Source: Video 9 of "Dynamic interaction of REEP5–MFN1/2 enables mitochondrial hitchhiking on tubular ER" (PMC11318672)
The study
The authors use cultured mammalian cells to ask whether REEP5, a protein that shapes tubules of the endoplasmic reticulum (ER), and the mitochondrial proteins mitofusin 1 and 2 (MFN1/2) have a part in how mitochondria move and are distributed.

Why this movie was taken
It is one of a pair, the other being in wild-type cells. Here both cells are live mouse embryonic fibroblasts (MEFs) lacking MFN1 and MFN2 (double knockout, DKO). Left panel, labelled Vector: cell expressing mEmerald alone. Right panel, labelled REEP5: cell expressing mEmerald-REEP5. The opening image shows only the mEmerald channel (cyan); the time-lapse shows the ER marker HaloTag-KDEL (green) and mitochondria labelled with mito-RFP (red). Laser-scanning confocal, one frame every 9 s; the caption gives 4 min 30 s, but the printed clock reaches 288 s. Played at 7.5 frames/s. Scale bars 2 µm.

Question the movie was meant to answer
In cells without MFN1/2, how do mitochondria move relative to the ER, and does this differ between the vector and REEP5 cells?

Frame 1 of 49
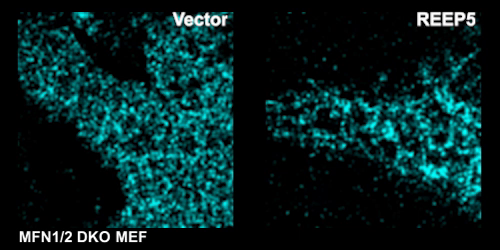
In these fibroblasts the ER is a continuous membrane network of sheets and tubules. REEP5 helps keep the tubules curved through hairpin-like membrane segments and an amphipathic helix; for this protein family, self-assembly into curved scaffolds probably matters more than simple wedging [PMC10162974]. Mitochondria lie among these tubules, often in close contact. From other work, they travel along microtubules by kinesin and dynein, and some move together with sliding or growing ER tubules. MFN1 and MFN2 are outer-membrane GTPases that fuse mitochondria. MFN2 is also linked to transport [PMC5832425] and to ER contacts, although electron microscopy of MFN2-knockout fibroblasts found more contacts, not fewer [PMC3460865]. Both cells lack both mitofusins, so their mitochondria are probably short and fragmented, but neither they nor the ER marker is shown yet. The experiment asks how mitochondria move relative to the ER without mitofusins, and whether added REEP5 changes that.

For now the frame shows only what each cell expresses. In the vector cell, mEmerald alone spreads through the cytoplasm and fills the cell evenly to its edges, as expected of a soluble protein; the fine grain is mostly detector noise. In the other cell, mEmerald-REEP5 gathers into short strands and patches around dark gaps along a tapering extension, which fits insertion into ER membranes. Confirming that location will need the KDEL marker, and a still image says nothing about motion.

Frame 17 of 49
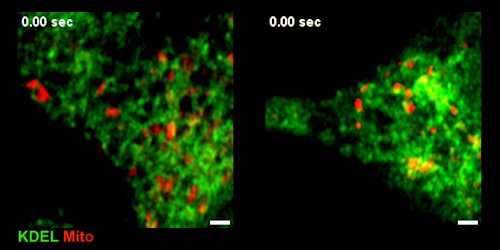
The mitochondria are now visible, and in both cells they are separate dots and short rods, mostly about 0.5 to 1.5 µm long. This fits the fragmentation expected when organelles keep dividing but cannot refuse without MFN1/2; added REEP5 has not restored long tubules. KDEL marks an ER meshwork that is dense in the cell body and sparser toward the edges. The two cells differ in where mitochondria sit in it. In the REEP5 cell the ER signal at mitochondria is about 1.5 times the cell average, and several lie against or on the densest patches. In the vector cell it is only about average, with many mitochondria among the meshes. Loss of mitofusins therefore does not keep mitochondria away from dense ER, though confocal overlap cannot prove membrane contact.

In the REEP5 cell, the KDEL-rich areas resemble the earlier mEmerald-REEP5 patches only loosely, hardly better than the soluble mEmerald does in the vector cell. The cell outlines also differ, so the expression image was probably taken at another moment and cannot confirm ER localization. A tight mitochondrial cluster lies near one REEP5-rich patch, while the narrow extension is nearly free of mitochondria. The clock reads zero, so motion remains untested.

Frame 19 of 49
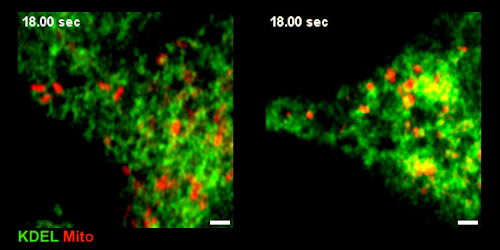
Mitochondria without MFN1/2 still move in both cells, so mitofusins are not strictly required for motility, although a few organelles over 18 s cannot show whether transport is normal. In the vector cell, one rod barely moves for 9 s and then appears to travel about 2 µm, ending beside a neighbour. That stop-and-go pattern, at roughly 0.2 µm/s, probably reflects motor-driven transport, while a rod deeper in the cell body stays nearly in place. The compact group near the edge separates into three pieces; these could be adjoining organelles moving apart or a division, since fission does not need mitofusins.

In the REEP5 cell, two dots now occupy the narrow extension, so it is no longer nearly empty. They may have travelled there or come into focus. The cluster in the KDEL-rich patch stays put, while others shift. The ER meshwork also rearranges, but too coarsely at this sampling to tell whether mitochondria move with particular tubules, and no clear difference between the cells has emerged.

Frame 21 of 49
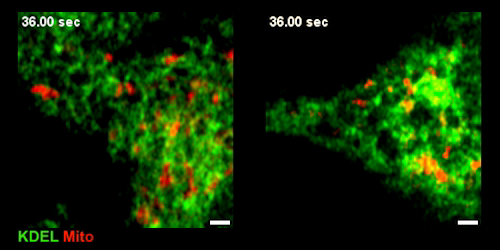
Without mitofusins, mitochondria can still meet and gather, but this probably does not mean that they fuse. In the vector cell, the three pieces near the edge draw together into two, then into one elongated clump over 18 s. Two rods farther in overlap and then appear side by side again. Outer-membrane fusion requires MFN1/2, so these are most likely separate organelles moving together or crossing. The regrouping also makes the earlier separation more likely to be shuffling than division.

In the REEP5 cell, mitochondria keep hugging the flank of the densest ER patch, suggesting local tethering, crowding or lack of track engagement. The lower cluster loosens at 27 s, then appears as a broader, elongated group at 36 s, while a short rod nearby turns with little net travel. The extension's dots dim and shrink, so focal drift could explain their changes as readily as transport. Both cells show mainly short-range rearrangement, with no clear REEP5-dependent difference yet.

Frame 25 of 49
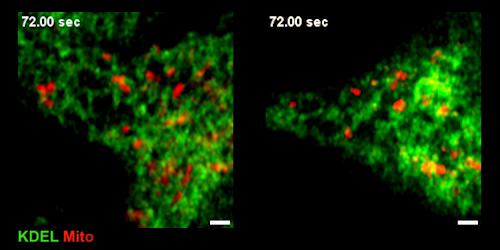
In both cells, many recognisable mitochondria shuffle locally rather than making sustained runs. This may reflect brief motor pulls opposed by tethering, competing motors or crowding. In the vector cell, the clump near the edge bends, branches and partly separates, yet stays within about 1 µm of its earlier place; its repeated regrouping again favours loosely associated organelles over fusion. In the REEP5 cell, a mitochondrion near the base of the extension shifts back and forth by about 1 µm with little net travel, and the lower cluster splits and regroups in place.

The ER remodels around them, but REEP5's dense patch mostly holds: it stays about one and a half times as bright as the cell average. It looks dimmer after 45 s largely because both cells dim together, which is not a biological change. The rounded mitochondrion on its flank now sits nearly 1 µm farther away, so any attachment there is not rigid. The vector cell's ER fills more of its upper margin while thinning on the opposite side of the cell body. The extension still holds at least one mitochondrion, its brightness having recovered, which favours focal changes over loss. REEP5 still makes no clear difference to motility.

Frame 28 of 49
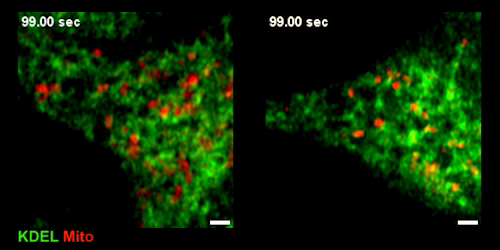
The REEP5 cell now gives its clearest sign of directed transport, so the local shuffling I described is not the whole behaviour. The rounded mitochondrion beside the dense ER patch pauses until 81 s, then apparently travels about 2 µm toward the extension by 90 s before slowing. Its neighbours do not make the same shift, so this is probably a motor-driven run along a microtubule without mitofusins.

The dense patch is still present at 90 s and then mostly breaks into a looser network by 99 s. The mitochondrion had thus already left, so the loosening did not release it. A thin ER strand appears toward the upper cell edge, with a mitochondrion near its end. That organelle was already there at 81 s, so the strand probably reached it, or came into focus, rather than carrying it. The nearby mitochondrial groups also loosen into smaller units.

In the vector cell, one group separates while the edge clump stays anchored and regroups. One run does not establish a REEP5 effect.

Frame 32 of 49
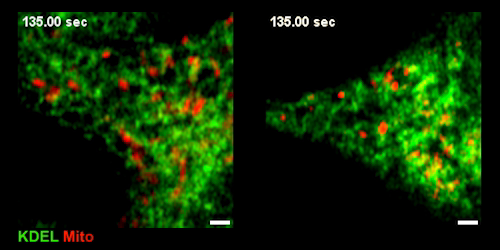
Mitochondria in the vector cell line up along its concave margin, which suggests a shared track there, probably a microtubule bundle parallel to the membrane. A short stacked pair at 99 s gives way to three spaced organelles by 117 s and a nearly continuous chain at 135 s. Without mitofusins, the chain is more likely closely packed organelles than a fused tubule. The anchored clump divides into two pieces by 126 s; they stay close, consistent with loose association. The surrounding ER opens into wider meshes, and some mitochondria border the gaps.

In the REEP5 cell, the earlier run does not continue: the two mitochondria near the base of the extension remain within about 1 µm of their places, consistent with stop-and-go transport. The thin ER strand and the mitochondrion near its end fade by 117–126 s, so both may have left focus. The lower mitochondrial group spreads but stays within dense ER. Both cells still mix local shifts with regrouping, so no REEP5 effect is evident.

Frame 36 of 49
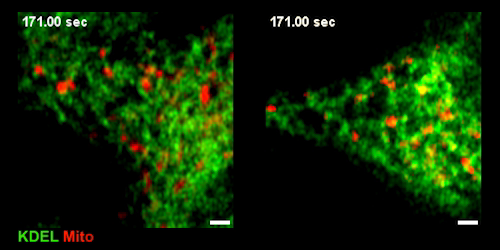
In the vector cell, the mitochondrial chain along the concave margin comes apart, which supports separate organelles rather than a fused tubule, given that three spaced mitochondria came together to form it. By 144 s it has broken into pieces. Between 153 and 162 s one apparently travels about 2 µm along the margin, away from the cell body, while its dim neighbour and a short rod stay behind. This strengthens the case for a track there and for motors acting on individual mitochondria, although that organelle then fades. Two mitochondria in the outer lobe meet as a doublet by 171 s, probably without fusing.

In the REEP5 cell, the mitochondrion farthest out in the extension creeps about 1.5 µm away from the cell body over 36 s, reaching the point where the extension leaves the imaged field. This is far slower than the earlier run and perhaps carried along with shifting ER or cytoplasm. Briefly threadlike mitochondria nearby suggest pulling. The ER opens large gaps in the extension but becomes dense again in the cell body, so its packing is reversible. Both cells mix runs and local shifts, so a REEP5 effect remains unproven.

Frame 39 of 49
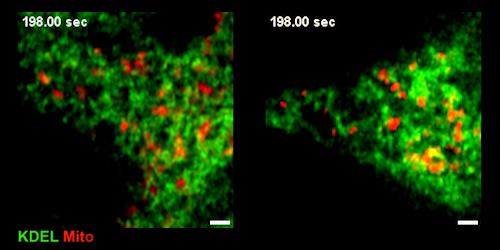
In the REEP5 cell, the outermost mitochondrion in the extension reverses, moving about 1 µm back toward the cell body by 189 s and then nearly stopping. Its earlier outward creep was therefore not a committed trip; opposing motors or shifting ER could cause this. The ER there thins to strands around a reopened gap, and small mitochondria persist beside them, compatible with local association. In the cell body, scattered mitochondrial signal becomes a dense group about 3–4 µm wide, overlapping KDEL-rich ER by 198 s. It forms where the lower cluster sat for most of the first two minutes, so this looks like a favoured site refilling rather than a new gathering. Mitochondria probably converge there, though some may enter focus.

In the vector cell, clustering is just as dense for a moment but shorter-lived at any one site. The outer-lobe doublet meets a neighbour, then separate mitochondria reappear. A ring-like group around 189 s breaks into pieces 9 s later, and a large rod deeper inside turns with little net travel. The contrast is therefore more in how often one region is refilled than in how tightly mitochondria pack, and it rests on one cell each.

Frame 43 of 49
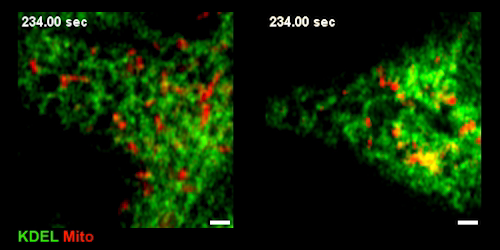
In the REEP5 cell, the mitochondrial group in the cell body persists for another 36 s. It thins at 207 s, then tightens to about 3 µm within KDEL-rich ER by 225–234 s. Its duration does not set it apart, because the earlier cluster at the same place was comparably dense and lasted at least as long; what recurs is the site. Tethering to packed ER could hold mitochondria there, but thick ER and crowding would also increase the overlap. A mitochondrion near the base of the extension appears to creep about 2 µm inward by 225 s, then stalls. Most mitochondria farther out fade, so inward traffic may be depleting the extension, though some have probably left focus. The ER gap there closes while another opens in the cell body.

In the vector cell, the upper group packs together at 207 s but scatters into small pieces by 234 s. Deeper inside, two rods align end to end with a visible break, probably sharing a track rather than fusing. The REEP5 cell has the steadier cluster, but two cells cannot establish a REEP5 effect.

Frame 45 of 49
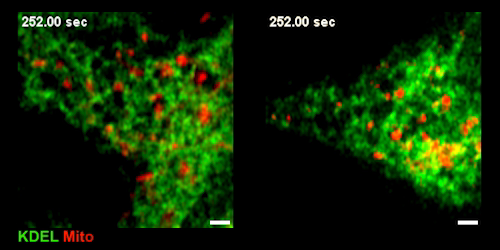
In the REEP5 cell, the mitochondrial gathering is a dynamic assembly held within one region, not a fixed clump. The tight group breaks into several separate pieces by 243 s, then regroups by 252 s into a broader mass about 5 µm wide, still overlapping KDEL-rich ER. Since fusion is unavailable, individual mitochondria are probably jostling and being kept nearby by weak, reversible contacts, crowding or local track layout. The ER gap in the cell body largely fills, so its membrane remodels as the mitochondria regroup.

My suggestion that inward traffic was depleting the extension now looks weak: small mitochondria appear midway along it at 243 s and near where it leaves the field at 252 s, by outward movement or by entering focus.

In the vector cell, the aligned rods separate, one staying within about 1 µm while its partner gives way to a rounded organelle. This supports alignment without fusion. The staying rod is a compact, bright spot of mitochondrial mass, and the others remain scattered, so the REEP5 cell's gathering is broader rather than simply denser.

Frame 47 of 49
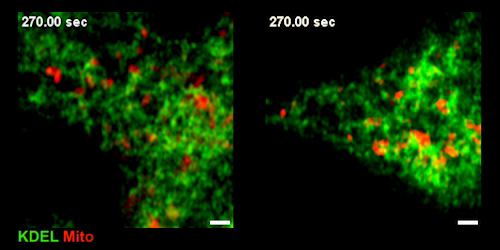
In the REEP5 cell, the gathering loosens again, so the mitochondria are confined to a region rather than bound in a stable cluster. The broad mass separates by 261 s into a strip along one border of the KDEL-rich ER and a lump deeper in. By 270 s, distinct clumps sit mostly around the still-dense membrane. Much of the earlier overlap may therefore have been mitochondria above, below or beside packed ER, which weakens the case for tight tethering. Near the lower cell margin, two neighbouring mitochondria become a ring-like group about 1.5 µm wide, probably by packing or bending rather than fusion.

In the vector cell, mitochondria deep in the cell body now form a compact group about 2 µm wide around the earlier rod, as dense as any in the REEP5 cell, so close gathering does not need added REEP5. A mitochondrion in the outer lobe apparently moves a little over 1 µm inward in 9 s, then slows and appears as a doublet. The surrounding KDEL signal is sparse, so dense ER is not needed where it stops. The clustering contrast is weaker than I suggested.

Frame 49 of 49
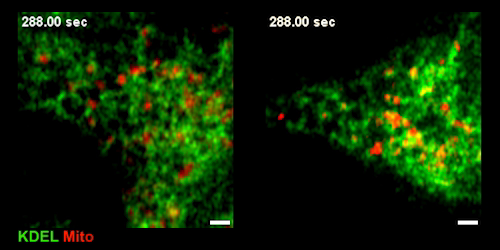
In the REEP5 cell, the gathered mitochondria spread out again: the deeper lump becomes an oblique string by 279 s, then two groups by 288 s, one around KDEL-rich ER and the other nearer the extension, beside looser meshwork. This string could reflect a shared microtubule track or brief pulling. The ring-like group separates into two pieces and packs together again, favouring close association over fusion. In the extension, the outermost mitochondrion dims and appears more than 1 µm away at 279 s, then a bright one is back near the earlier place at 288 s; it may have stepped out and back, or two organelles may have passed through focus.

In the vector cell, the outer-lobe doublet seems to part: one member moves about 1 µm farther inward by 279 s while a fainter one stays. The compact group deep in the cell body loosens by 288 s, and the rod below it stays nearly in place.

Overall, mitochondria without MFN1/2 still make short runs, pauses and reversals beside a remodelling ER. Added REEP5 neither restores long mitochondria nor clearly changes their motility. Both cells gather mitochondria for tens of seconds; the REEP5 cell does so more often at one site and with more overlap with dense ER, but one cell per condition cannot attribute this to REEP5.

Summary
Both fibroblasts lack MFN1/2, so their mitochondria can divide but cannot carry out normal outer-membrane fusion. They remain dots and short rods throughout (0–288 s; median length about 1.1 µm), among a KDEL-marked ER network that is denser in the cell body than at the periphery. Movement persists, probably driven by microtubule motors; some short shuffles could be actin-based [PMC5793800]. Most mitochondria shuffle within about 1 µm per 9 s, with occasional runs of about 2 µm: one in the REEP5 cell at 81–90 s and one in the vector cell at 153–162 s. In the REEP5 cell's extension, a mitochondrion creeps outward until 171 s, then turns back by 189 s. Groups repeatedly form and separate, including the vector cell's marginal chain (135–144 s), which favours loose association over fusion. The ER also remodels: a dense patch in the REEP5 cell loosens at 90–99 s and later reforms, and gaps open and refill. One site in that cell's body holds a mitochondrial cluster for most of the movie; it thins at 162–171 s, refills by 189–198 s and spreads by 288 s. The vector cell also forms dense groups (189 s; 261–279 s). Brightness steps shared by both cells are not biological.

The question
Partly answered. Without MFN1/2, mitochondria still move, pause and reverse beside the ER (frames 26–27, REEP5; 34–35, vector; 36–38, REEP5 extension). Clear joint movement of a mitochondrion with an ER tubule was not resolved: 9 s sampling is too slow for the fine network. REEP5 does not visibly lengthen mitochondria or clearly change their motility: 71% of bright mitochondria in the vector cell and 77% in the REEP5 cell have one within 1 µm in the next frame. In the paired wild-type movie mitochondria are longer, and in its REEP5 cell long mitochondria come to point outward in a fan; nothing similar happens here. This fits mitofusins being needed for such outward movement with REEP5, but fragmentation itself could also prevent it, and one cell per condition cannot decide.

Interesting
1. Mitochondria in the REEP5 cell repeatedly refill one region (0–153 s and 189–279 s) without staying attached. Weak ER contacts, crowding or local track layout could confine them. The vector cell packs mitochondria as densely, but at shifting places. Confidence is moderate for the recurring site and low for a REEP5 cause. Tracking many cells with a proximity-based contact reporter, with and without REEP5, would test this.

2. Mitochondria in the vector cell line up along the concave margin, and one then moves along it (117–162 s). A microtubule bundle could follow that edge. Confidence is moderate for alignment and low to moderate for a shared track. Live tubulin imaging and brief nocodazole treatment would test it.

3. Mitochondria in the REEP5 cell lie on locally KDEL-rich ER more than chance predicts (about 65% of their area, against 50% when the ER image is displaced), but not in the vector cell (45% or less, against 48%). The wild-type pair differs in the same direction. REEP5 might favour ER overlap even without mitofusins, or these cells may simply be thicker. Confidence is moderate for the overlap and low for a REEP5 cause. Contact reporters or electron microscopy in many cells would test it.

